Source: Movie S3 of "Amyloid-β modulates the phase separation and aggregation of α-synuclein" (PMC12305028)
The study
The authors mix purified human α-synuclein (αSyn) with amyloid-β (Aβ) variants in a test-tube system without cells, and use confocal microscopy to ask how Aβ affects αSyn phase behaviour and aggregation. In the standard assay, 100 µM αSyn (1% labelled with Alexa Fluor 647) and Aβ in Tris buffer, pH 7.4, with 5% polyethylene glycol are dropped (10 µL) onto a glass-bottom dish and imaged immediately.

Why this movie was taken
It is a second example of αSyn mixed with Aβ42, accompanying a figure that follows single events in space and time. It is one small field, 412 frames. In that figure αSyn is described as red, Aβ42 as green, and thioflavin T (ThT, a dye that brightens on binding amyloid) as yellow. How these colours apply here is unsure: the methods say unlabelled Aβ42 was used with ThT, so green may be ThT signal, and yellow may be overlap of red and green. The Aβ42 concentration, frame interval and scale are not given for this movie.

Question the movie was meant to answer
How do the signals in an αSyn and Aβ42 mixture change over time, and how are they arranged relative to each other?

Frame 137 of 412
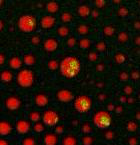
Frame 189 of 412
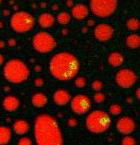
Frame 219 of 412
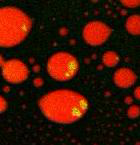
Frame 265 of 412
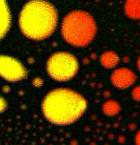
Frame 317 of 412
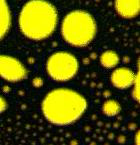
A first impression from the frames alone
Young and old condensates gain second-channel signal together, so local position, not droplet age, seems to set the change. Frames: this glass is almost empty at frame 200 and fine αSyn puncta appear from about 212. By 247-265 the puncta nearest the origin side have already shifted toward the second channel, in step with neighbouring droplets whose αSyn has been condensed since about frames 94-137. Puncta farther away are still αSyn-weighted and shift later, as do the large droplets there. Inference: if each condensate aged on its own clock, puncta under 50 frames old should lag well behind. Near-simultaneous change suggests a cue shared through the surrounding solution (soluble Aβ42, seeds, ThT, salt or protein concentration, drying). Alternatively, the puncta may be older droplets that settled from above.

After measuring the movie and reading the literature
Position outweighs droplet age in dye switch timing
In one small movie field, droplets that appeared late gained the amyloid-dye signal at about the same time as much older droplets at the same left-right position, so position predicts the switch far better than age; why position matters was not tested.

The cause of the timing could not be tested: no drop edge, evaporation, depth or solution measurement exists in these files. What can be tested is whether each αSyn condensate keeps its own clock, in one field of one movie.

A fusing droplet sweeps the lower glass near frames 186-200, and a carpet of puncta then brightens in place. The 33 measured puncta switch at a median age of 58 frames; 21 older objects at a median of 94, some near 190. Even so, 10 of the 21 older objects switch before young puncta at the same x and the rest after or together, with a median difference of about one frame. Over 61 tracked objects, position explains 76% of the variance and birth alone 5%; birth's slope with position included is 0.06 (CI -0.03 to 0.15) where a private clock predicts 1. A cruder test of 88 objects gives a small positive slope, 0.08 (CI 0.01-0.17). So age is a minor factor at most.

Several results limit 'together'. Two of three large clump-bearing droplets lead by 10-11 frames, brighter objects switch earlier, and puncta lag more at a high threshold. Saturation and black level may contribute. Puncta may also contain older protein left on the glass.

The front runs left to right, roughly as αSyn condensation did earlier, though that earlier fit is loose (R2 0.45). Both large whole clump-free droplets convert left to right. In both measured clump-bearing droplets of sm03 conversion starts on the side away from the clump, and distance from the clump alone explains R2 0.00-0.08. With position included, that distance has a positive coefficient and adds 0.06-0.07, so local seeding is not excluded. Within-droplet directions vary widely, -50 to +37 degrees.

sm02 repeats the front (1 of 1), but its carpet is too noisy to test age (R2 0.12), and its first-converting region lies near a clump, so it does not tell the two readings apart.

The source paper reports a wave within a droplet, usually from an Aβ42 aggregate, and derives a rate from its speed. Its Fig. 3A shows a left-to-right ThT gradient in αSyn without Aβ42, which argues that Aβ42 is not required for such an order. Figs 1, 6, 7 and SI pictures were not opened.

My preferred cause is a gradient advancing from the drying drop's edge, suggested by a drop-edge movie in an earlier paper; spreading seeds remain possible. Fields at several distances and angles from the edge, sealed and unsealed, would decide.

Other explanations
1. Each condensate on its own age clock: about 5%. For: one fit has a small positive birth coefficient (0.084, CI 0.01-0.17). Against: far below 1 in both tests.
2. Aβ42 clump seeds the wave (paper): about 25% as main driver within clump-bearing droplets; a modest local effect is likely enough to keep. For: two of three large clump-bearing droplets lead by 10-11 frames; with a plane included, distance from clump has a positive coefficient (1.06, 0.28, 0.02) and adds R2 0.06, 0.07, 0.00; in sm02 the first-converting region (21,61) lies near the clump centroid (27,55), so sm02 cannot separate this from a field front. Against: distance alone explains R2 0.08, 0.00, 0.02 in 3 of 3 droplets; in both sm03 droplets conversion starts on the side away from the clump; 2 of 2 clump-free droplets convert in the same direction; αSyn-only gradient.
3. Puncta are old material (settled, or left by the swept film): about 25%. For: spots at f200-206, no z-stack. Against: gradual brightening in place.
4. Seeds or aggregates spreading between droplets: about 20%. Gives a front without drying; untested here.
5. Display, illumination or ThT penetration: about 5% for the front itself. Red precedes green at the same pixels and the ratio reaches about 1 everywhere. Saturation and black level likely affect the measured lag.

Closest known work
Nearest opened: PMC12305028 (source), same movie; reports the intradroplet wave and whole-channel kinetics. New here: the wave's direction continues across separate droplets, and individual condensate age adds little once position is known. PMC9992821 (passages): same group's drop assay, condensates at the edge of a drop, ThT rise over about 20 min; no position-versus-age test in passages read. PMC12395293 (passages): same assay with Aβ40; keyword search found no wave or spatial timing. PMC12661020 (passages): evaporation can induce αSyn phase separation; sealed plates; no front in passages read. Abstract only: PMC8160217 (phase separation in an evaporating droplet), PMC10533390 (hnRNPA1 fibrils form non-uniformly within condensates). Seven searches; ref. 40 of the source (earlier propagation work) was not found or read.

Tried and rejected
Thresholds 0.3 and 0.7: 0.3 gives false early onsets in dim puncta, 0.7 gives larger puncta lag; both kept in the record. Fixed-pixel births are too late for drifting droplets, so backward tracking with a drift limit was used; large droplets' births were set by hand from the frames. sm03 speed in µm/s: no scale or frame interval. For sm02, matching to Fig. 4 by eye suggests roughly 0.3 µm/s from 2.4 px/frame, approximate only. sm02 between-droplet fit: too few droplets. Distance from clump alone: R2 0.00-0.08; with a plane it adds at most 0.07. Not run: z-stacks, sealed chamber, fields at different drop-edge distances, gradient measurement in SI figures.

